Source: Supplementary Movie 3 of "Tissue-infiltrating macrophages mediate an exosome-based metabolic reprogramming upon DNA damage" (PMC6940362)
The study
The authors use mice in which the DNA repair gene Ercc1 is inactivated by Lys2-Cre (Er1F/-), which acts mainly in monocytes, macrophages and neutrophils. They test how unrepaired DNA damage affects macrophages and, through them, other tissues.

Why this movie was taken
It is one of four live confocal films comparing Er1F/- macrophages with Er1F/+ controls; this one is Er1F/-. Macrophages were grown from mouse bone marrow, transfected with CD9-GFP (green; CD9 is a membrane protein used as a marker of extracellular vesicles) and imaged 24 h later at 37 °C. Blue is not explained for the live films; elsewhere in the paper DAPI is the nuclear stain. Single panel. Each time point was a stack of 3-4 confocal sections; how the stacks are displayed is not stated. The file has 27 frames; frame interval and scale are not given. White and red arrowheads were added by the authors to point at places of interest.

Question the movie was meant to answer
Where is CD9-GFP in a living Er1F/- macrophage, and what, if anything, changes in the labelled structures over time?

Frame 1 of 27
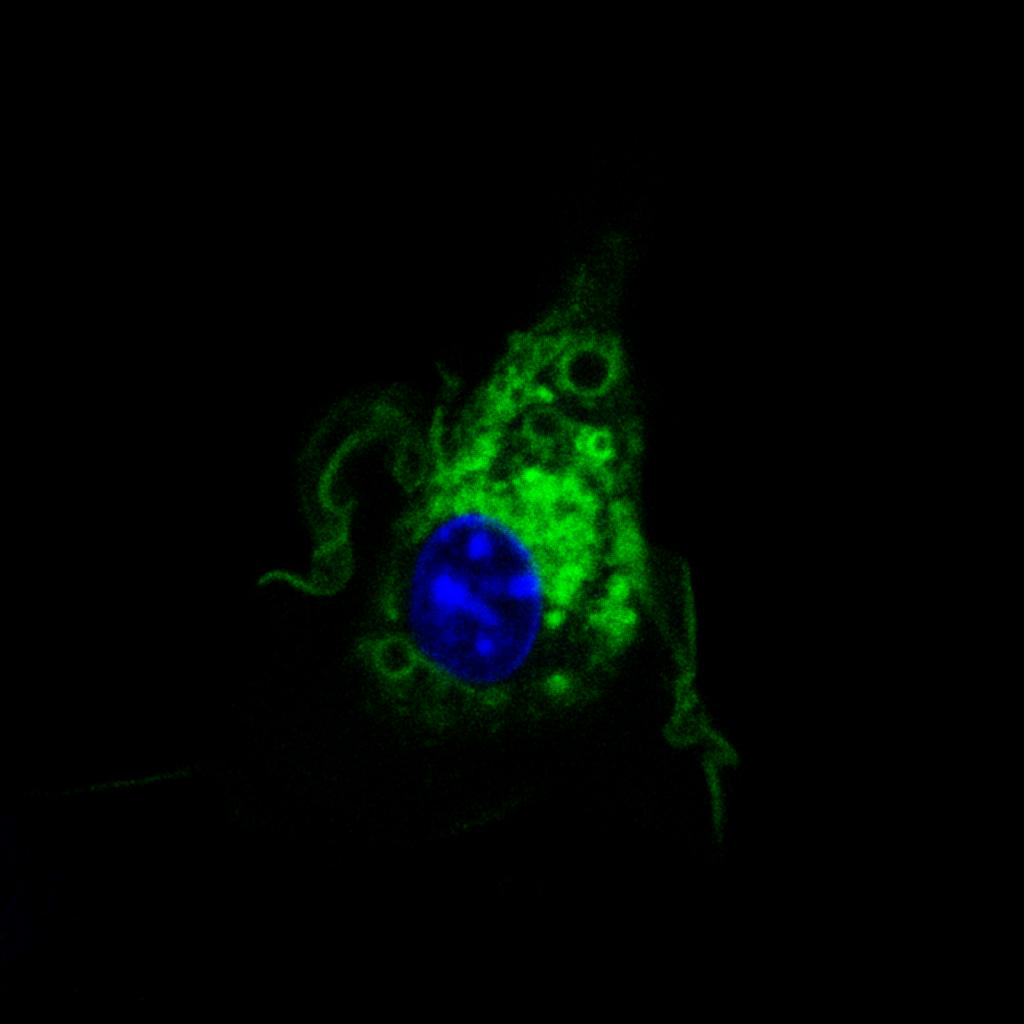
This macrophage, grown from Er1F/- bone marrow, should lack ERCC1, the partner of the XPF nuclease that cuts out helix-distorting lesions and helps repair interstrand crosslinks, so damage is expected to persist in its DNA. The film asks whether that nuclear stress shows up in membrane traffic. CD9 is a four-pass tetraspanin. In HeLa cells it passes briefly through late endosomes but settles mainly at the plasma membrane, and most CD9 vesicles bud there rather than from multivesicular bodies [PMC8289845].

At the start, the cell instead shows most of its CD9-GFP inside, in a dense cluster of puncta pressed against one side of the nucleus, where Golgi and recycling or late endosomes usually gather. Some of this pool may be newly made, overexpressed protein. CD9-GFP also outlines several round vacuoles with dark lumens, the largest toward the tapering end of the cell and another beside the nucleus; these are probably macropinosomes or enlarged endosomes, since single exosomes are too small to resolve. Brighter curved sheets along the flanks and a thread beyond one corner are probably ruffles and a retraction fibre. A very faint lamella already extends beyond the nucleus at the broad end, probably mostly below the imaged plane. The nucleus is smooth and intact, with the bright chromocentres typical of mouse cells, so nothing suggests apoptosis. One frame cannot show whether any vacuole is forming, fusing or secreting.

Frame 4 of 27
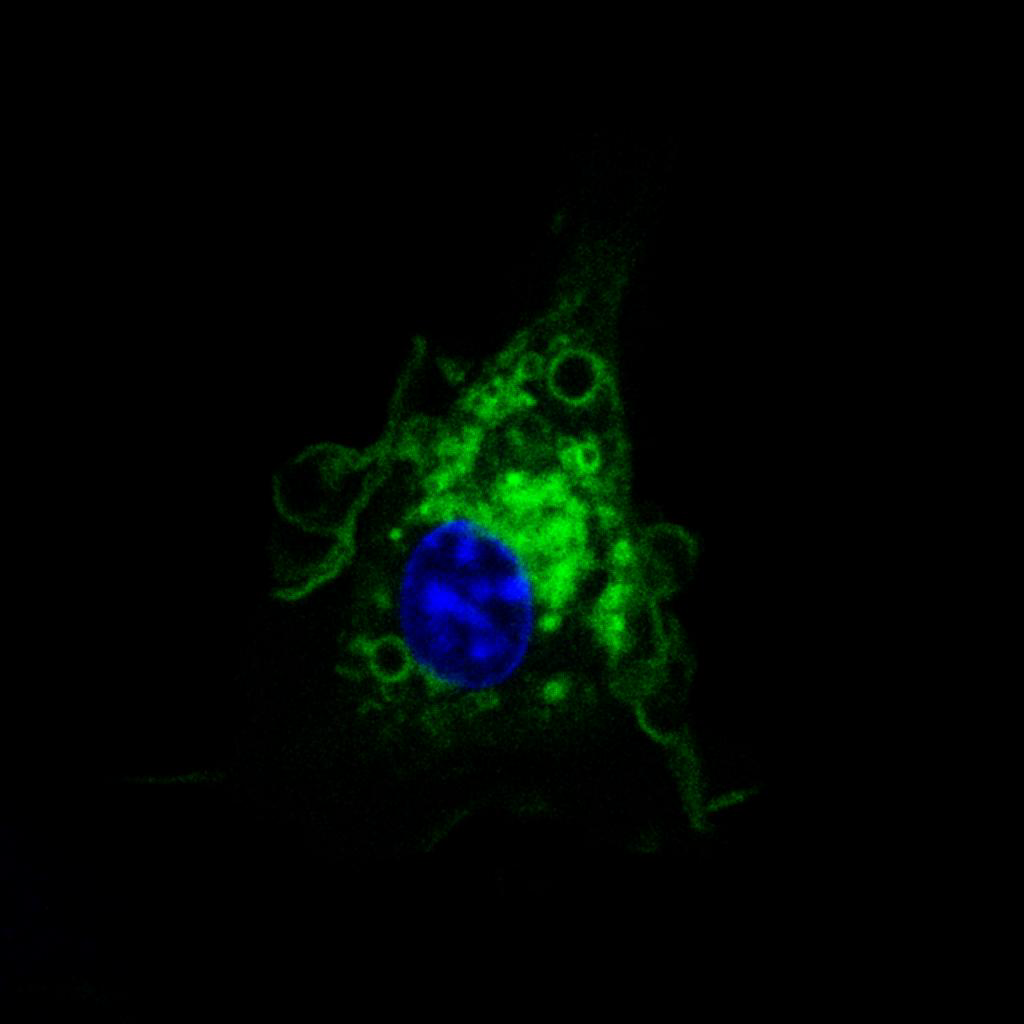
The macrophage is actively ruffling while its internal CD9 compartments stay largely in place. On both flanks, CD9-bearing membrane changes shape from one frame to the next. The curved sheet on the nuclear side unfolds into a branched fold and then bows into a wide loop, while the opposite fold, first a nearly straight strand, billows into rounded loops against the cell body. Such rapid bending fits actin-driven ruffles, so these flank structures are not retraction fibres. In other macrophages, ruffles that close on themselves trap fluid as macropinosomes, but no loop here is seen sealing or moving inward.

The large vacuole near the tapering end and the one beside the nucleus persist with little change in size, so neither has visibly fused with the surface or collapsed. Smaller rings near the larger vacuole become easier to distinguish, though a slight focus change could explain this. The perinuclear pool remains clustered, with no clear net export of CD9.

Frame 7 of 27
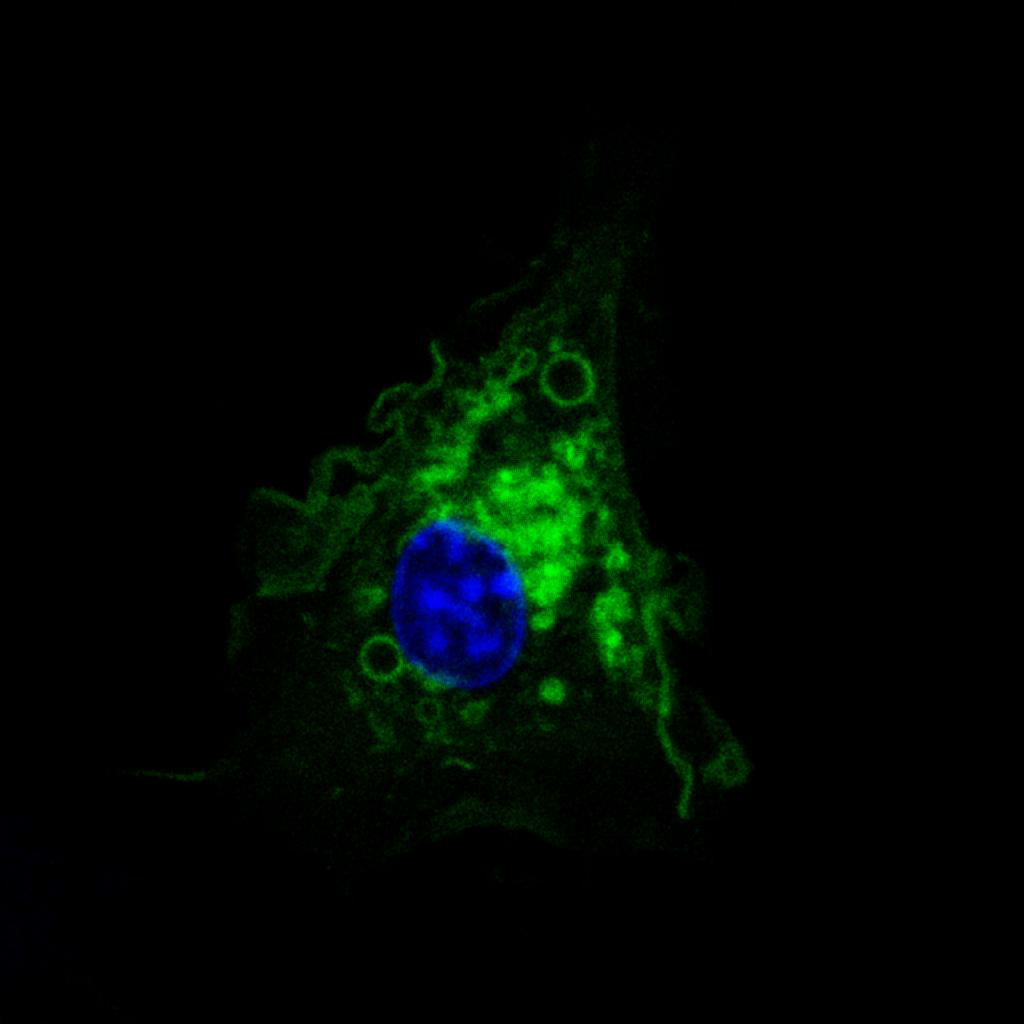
The macrophage keeps remodelling its surface, and the wide ruffle loop noted earlier subsides without visibly becoming a vacuole. The loop narrows first, then flattens into a broad, crumpled sheet, while new scalloped folds rise along the same flank toward the tapering end. On the opposite flank the rounded loops settle into one long fold against the cell, and a small tab at its tip broadens and curls. This turnover fits actin-driven ruffles that fall back without trapping fluid; in RAW264 macrophages about 70% of light-induced cups are lost without becoming macropinosomes [PMC8203412].

The imaged plane is also moving toward the substrate side, by stage drift or because the cell body settles. The chromocentre pattern changes step by step, the faint lamella beyond the nucleus brightens, and the perinuclear pool dims by about a tenth. Part of the loop's flattening could come from this. So could the smaller changes inside: the puncta touching the vacuole beside the nucleus are no longer distinct, the small bright ring beside the perinuclear pool loses its clear lumen, and another small ring appears below the nucleus. Both large vacuoles keep their size, so neither shows fusion or discharge, and the dimming of the pool is not evidence of export.

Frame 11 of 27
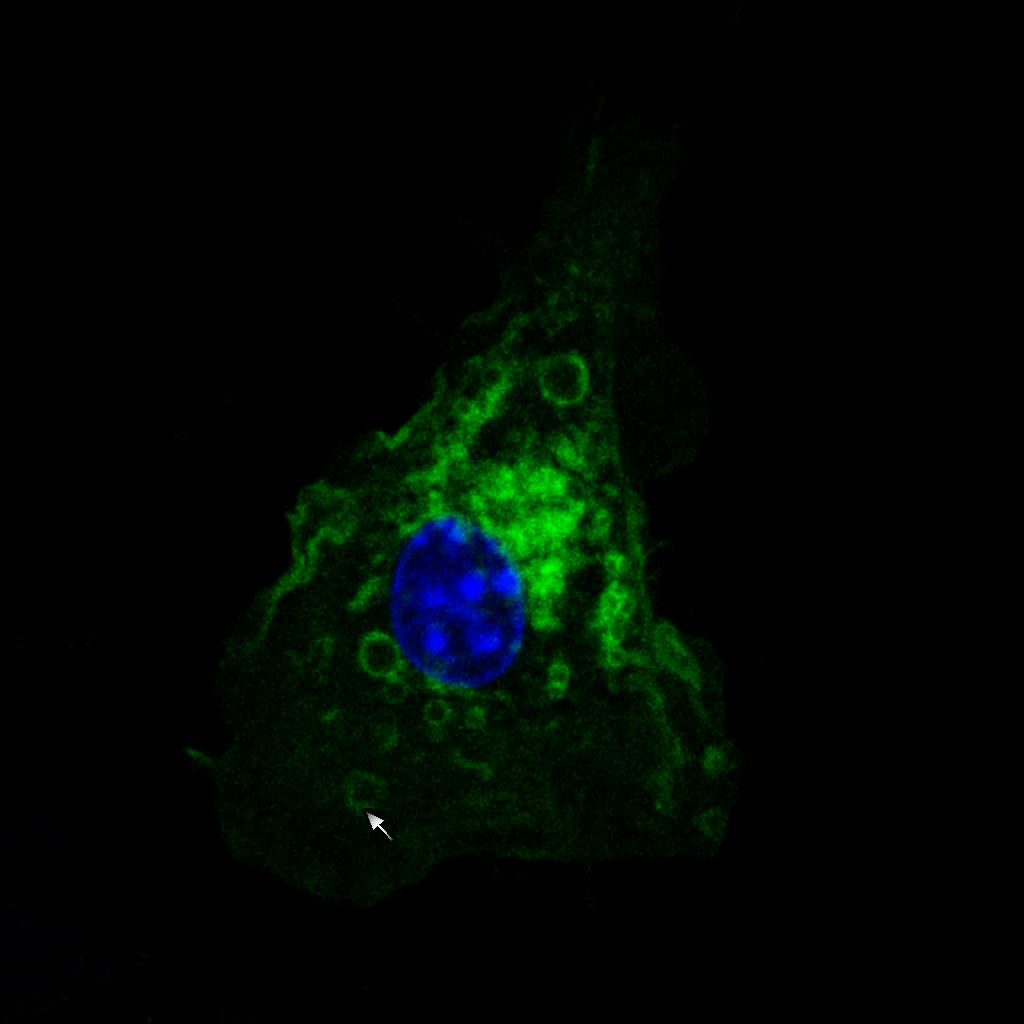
The macrophage's lamella comes clearly into view, and its front also advances. Most of the gain in signal is probably the imaged plane reaching the substrate side: CD9-GFP in the lamella brightens about fourfold near the arrowhead, membrane over the nuclear profile brightens too, and the chromocentre pattern changes over. The lamella was already there as a faint veil, so the spreading itself is modest. The concave margin moves out by about a seventh of a nuclear diameter, and the corner nearest the arrowhead bulges outward, probably driven by branched actin. The thread beyond the flank shortens toward the cell, as a retraction fibre being pulled in would.

Within this lamella, a CD9-lined structure takes shape at the authors' arrowhead. A spot present at the start of the interval becomes a short rod, a curved strand, then a faint, nearly closed ring well away from the perinuclear pool. That sequence fits a ruffle on the upper surface curling into a cup, which could seal as a macropinosome. A tubular endosome rounding up, or a vacuole entering focus, would look similar. Closure is not yet visible, and nothing shows secretion.

The flank ruffles meanwhile collapse into tighter folds, and the long opposite fold fades and breaks up. A bright spot below the nucleus resolves into small, stacked rings, possibly endosomes in contact. Both large vacuoles and the perinuclear pool persist.

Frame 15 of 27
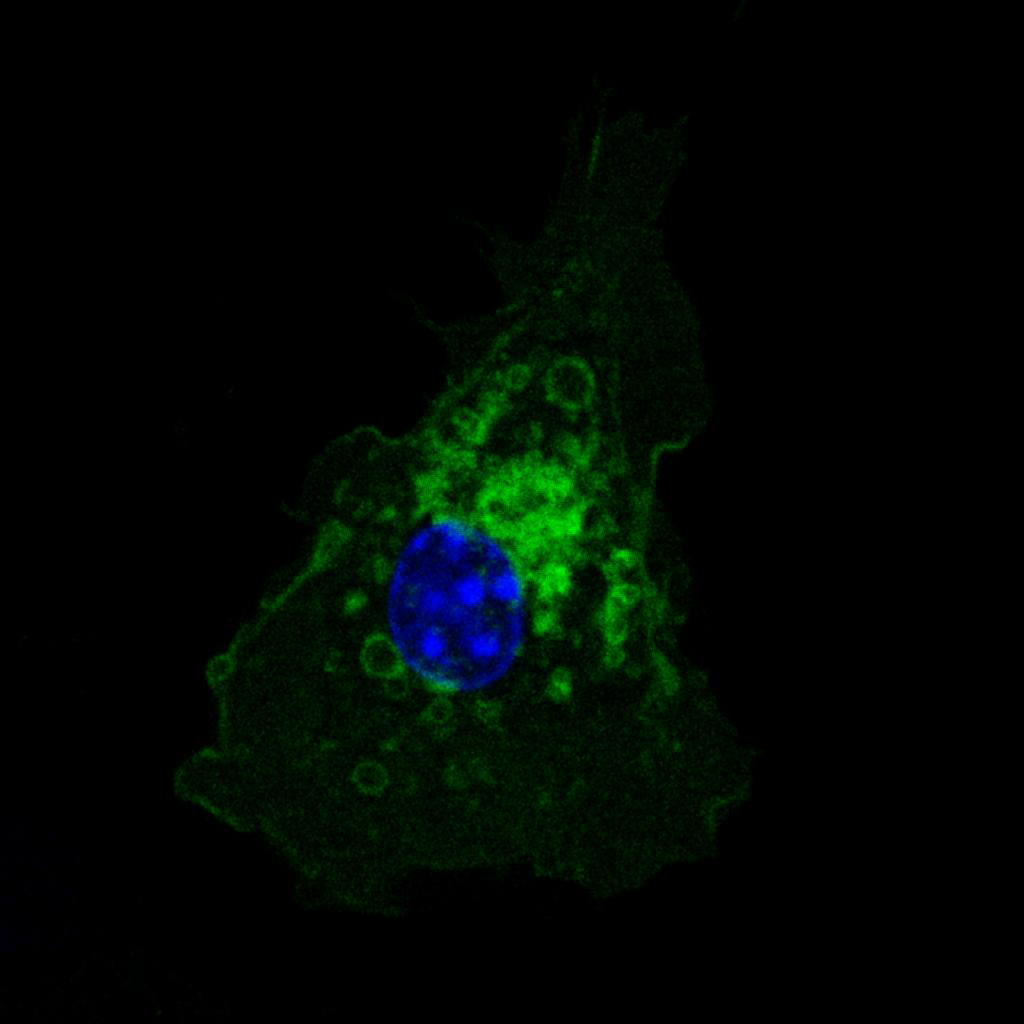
The macrophage has probably completed a macropinosome in its lamella. The structure at the authors' arrowhead stays an uneven, angular loop at first, becomes a flattened oval, then rounds into a continuous CD9-lined ring about a fifth of a nuclear diameter across and shifts slightly toward the nucleus. A sealed vesicle relaxing after its actin coat is lost would round up this way. The chromocentre pattern and lamella brightness are now nearly steady, so a vacuole merely settling into focus becomes less likely. A short strand beside it opens into faint small rings, perhaps by the same route. CD9 on the new ring could come from surface membrane or from a tubular endosome that rounded up; its direction, inward or outward, is not shown by the label alone.

The lamella keeps widening on both flanks, while its smooth front becomes scalloped and pulls back at the corner that had bulged. The crumpled flank ruffles flatten into edge folds. The bright column beside the nucleus resolves into small touching rings, whereas the stacked pair below loses its two separate lumens, through fusion or focus. Both large vacuoles and the perinuclear pool persist, so no discharge is visible.

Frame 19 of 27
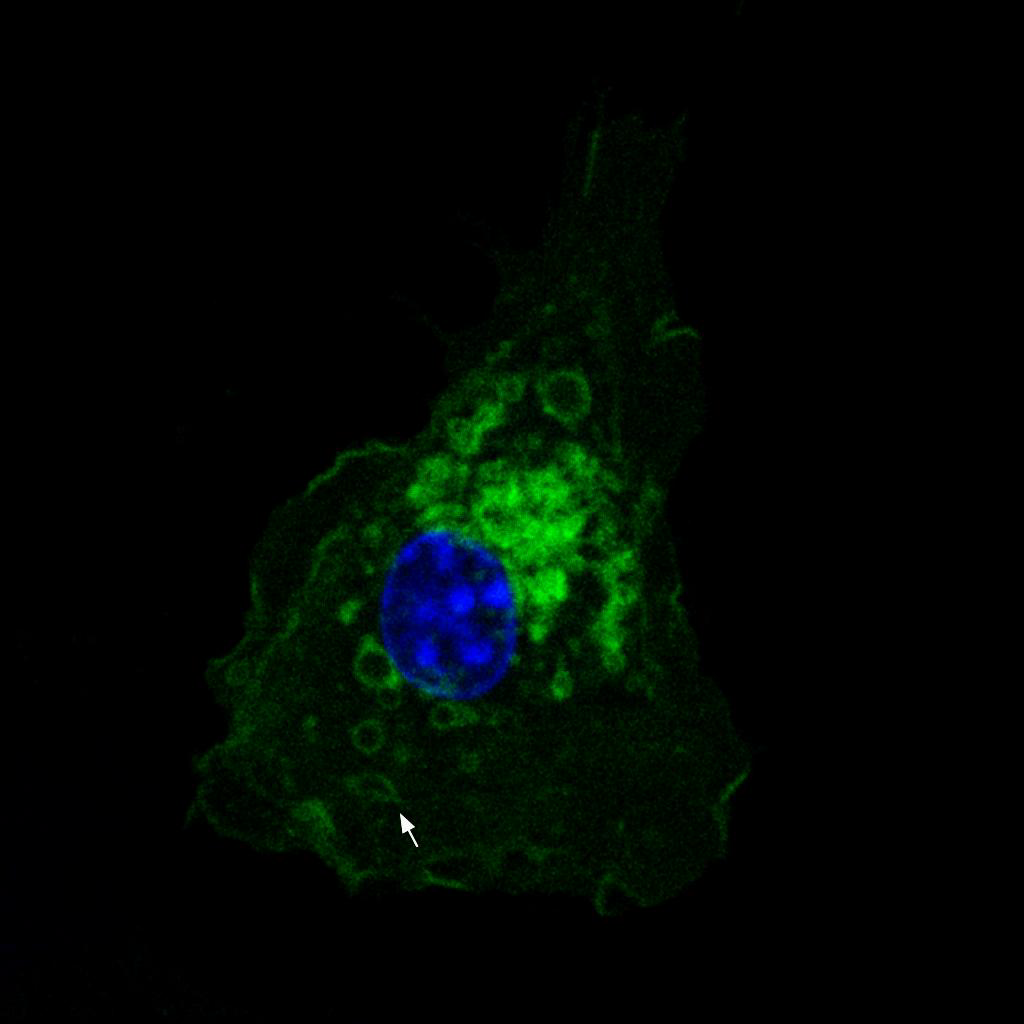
The macrophage carries its new vacuole inward, which strengthens the macropinosome reading. The CD9-lined ring in the lamella moves toward the nucleus at every step, slows by the last, and ends about a third of a nuclear diameter closer, staying closed and shrinking only slightly. In other cells, endosomes depend on dynein for long inward runs [PMC3167862], so transport along microtubules is a likely cause. Small vesicles beside it barely move, so rearward flow of the whole lamella explains it less well. This track runs opposite to what secretion would require.

A second structure now forms at the arrowhead, close to where that ring first rounded up: a faint patch becomes a curved, still-open CD9 fold, probably another ruffle curling into a cup. It has not sealed. A third forms at the flank margin beside the nucleus, where a curl of the edge leaves a small closed-looking ring just inside a bulge of thin membrane.

The front turns over rather than simply advancing. The corner nearest the arrowhead withdraws, the middle throws out a lobe and pulls it back, and the far side still creeps forward, with folds along the edge that could supply such cups. Meanwhile lamella fills the concave flank beside the nucleus. Both large vacuoles and the perinuclear pool persist, so discharge remains undetected.

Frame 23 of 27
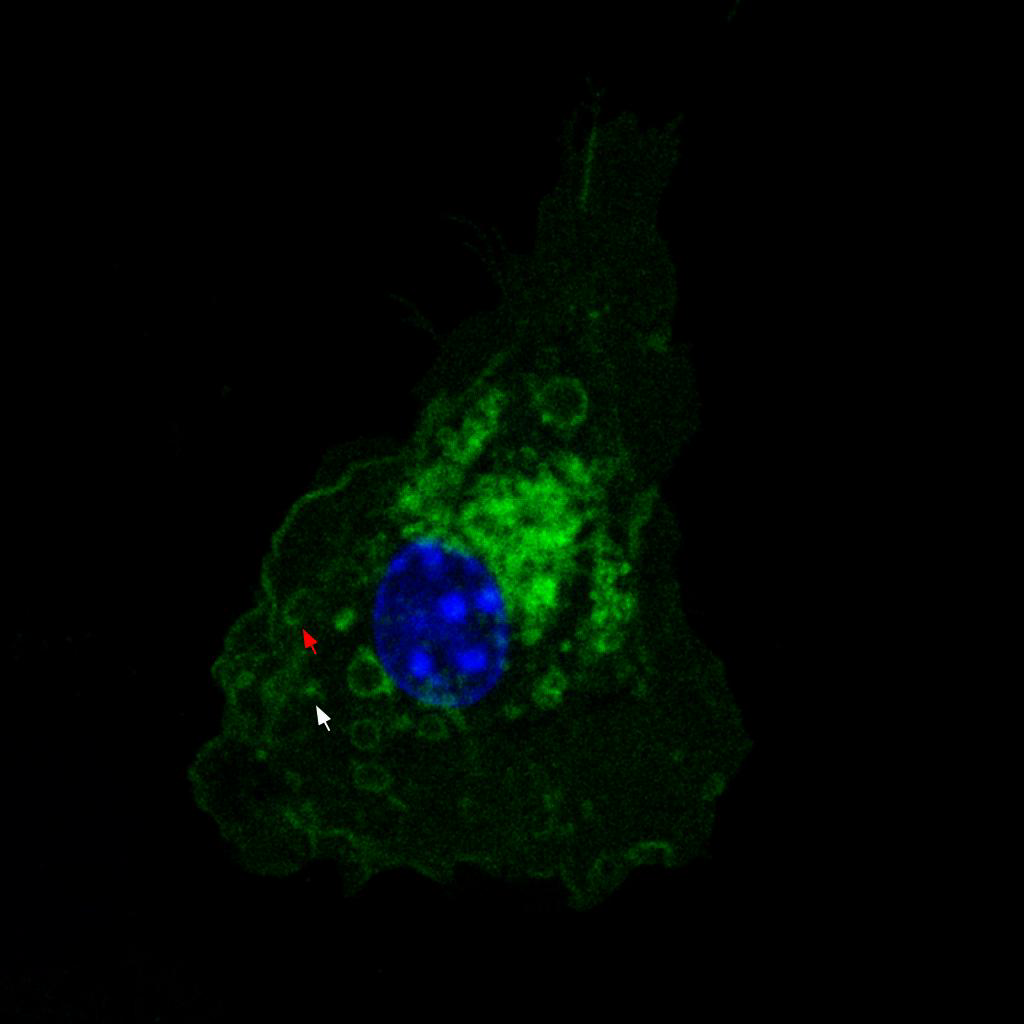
The macrophage appears to finish a second macropinosome. The open CD9 fold at the earlier arrowhead joins into a tailed ring almost at once, then loses most of its tail and becomes a closed oval that drifts slightly toward the nucleus. This repeats the first vacuole's sequence, making chance focus shifts a weaker explanation for both. The first vacuole has nearly stopped beside the nucleus, so its inward run was brief.

The small ring at the flank margin meets the cell edge, swells into a bright double profile, and by the end is reduced to a compact spot. Fusion with the surface fits, but so does an edge fold that never sealed; no CD9 appears outside.

Deeper in the same flank, a long ruffle gives way to a broad, diffuse CD9 patch, which soon shrinks to small spots at the white arrowhead. The ruffle probably folded down onto the cell and broke up, perhaps leaving small vesicles. At the red arrowhead, a short strand left where that ruffle lay bends into a faint curved profile, possibly another cup; its closure is unclear. Thin lamella also extends beyond the bright flank fold.

Both large vacuoles and the perinuclear pool persist, though the pool dims by about a tenth, as bleaching or focus could cause.

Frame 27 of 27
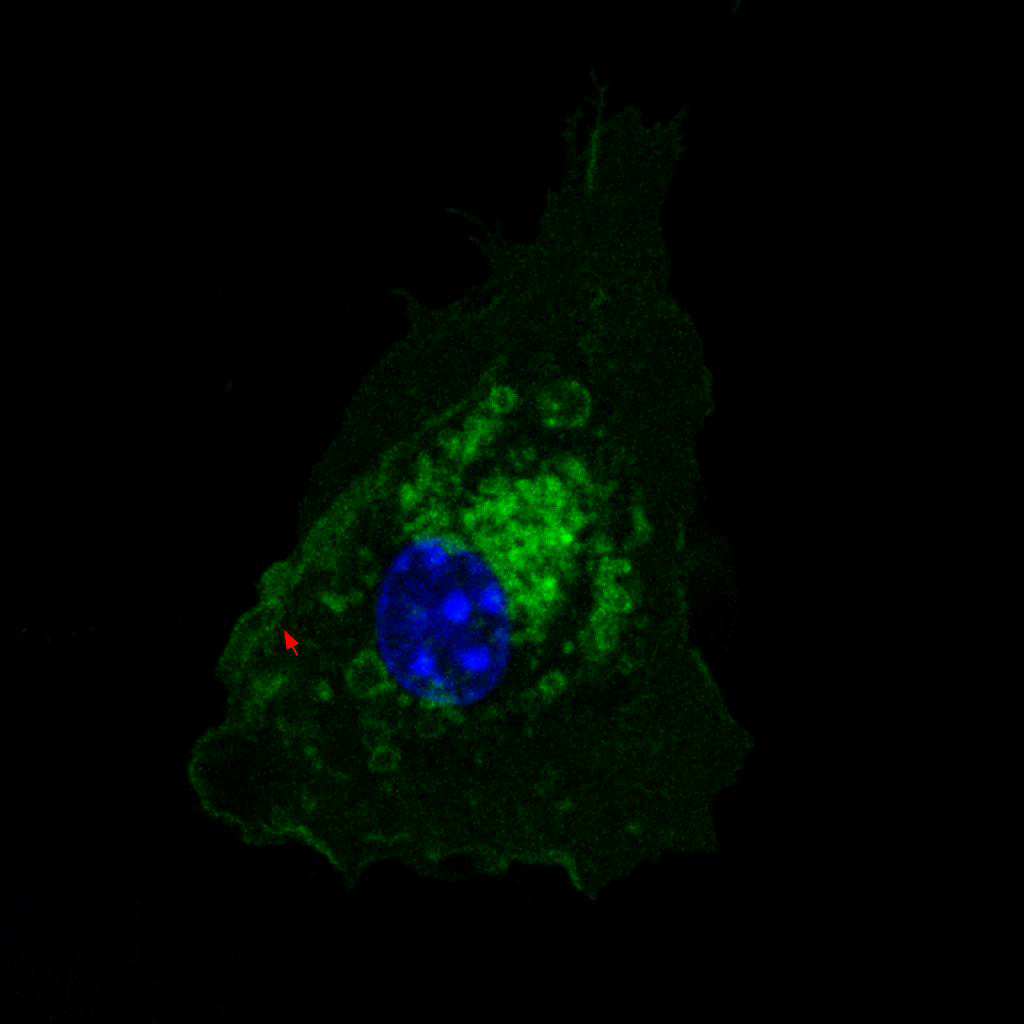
The macrophage loses another small CD9 ring at its flank margin. At the red arrowhead, the curved profile becomes a nearly closed ring whose tail already touches the flank ruffle, flattens into a fold continuous with that ruffle, reappears as a smaller ring, and is gone in the last frame, where a thickened, folded margin lies beside its former place. Fusion of a vacuole with the plasma membrane fits. Because the ring grew from a ruffle remnant and stayed in contact with a ruffle, a cup that never sealed and flattened back fits as well; a ring leaving focus is also possible. The spot left by the earlier margin ring has vanished too. No cargo is seen outside, so exosome release is not shown.

At the white arrowhead, a spot steps inward and resolves into a tiny ring, consistent with uptake from the collapsed ruffle. The second macropinosome moves in until it abuts the first and becomes smaller and rounder, while the first fades; merging or a change of plane could explain the loss.

Thin lamella, probably actin-driven, straightens the concave flank toward the tapering end and bulges on the opposite flank. The two large vacuoles and perinuclear pool persist, so visible CD9 exchange remains mostly peripheral; one cell cannot tie any of it to ERCC1 loss.

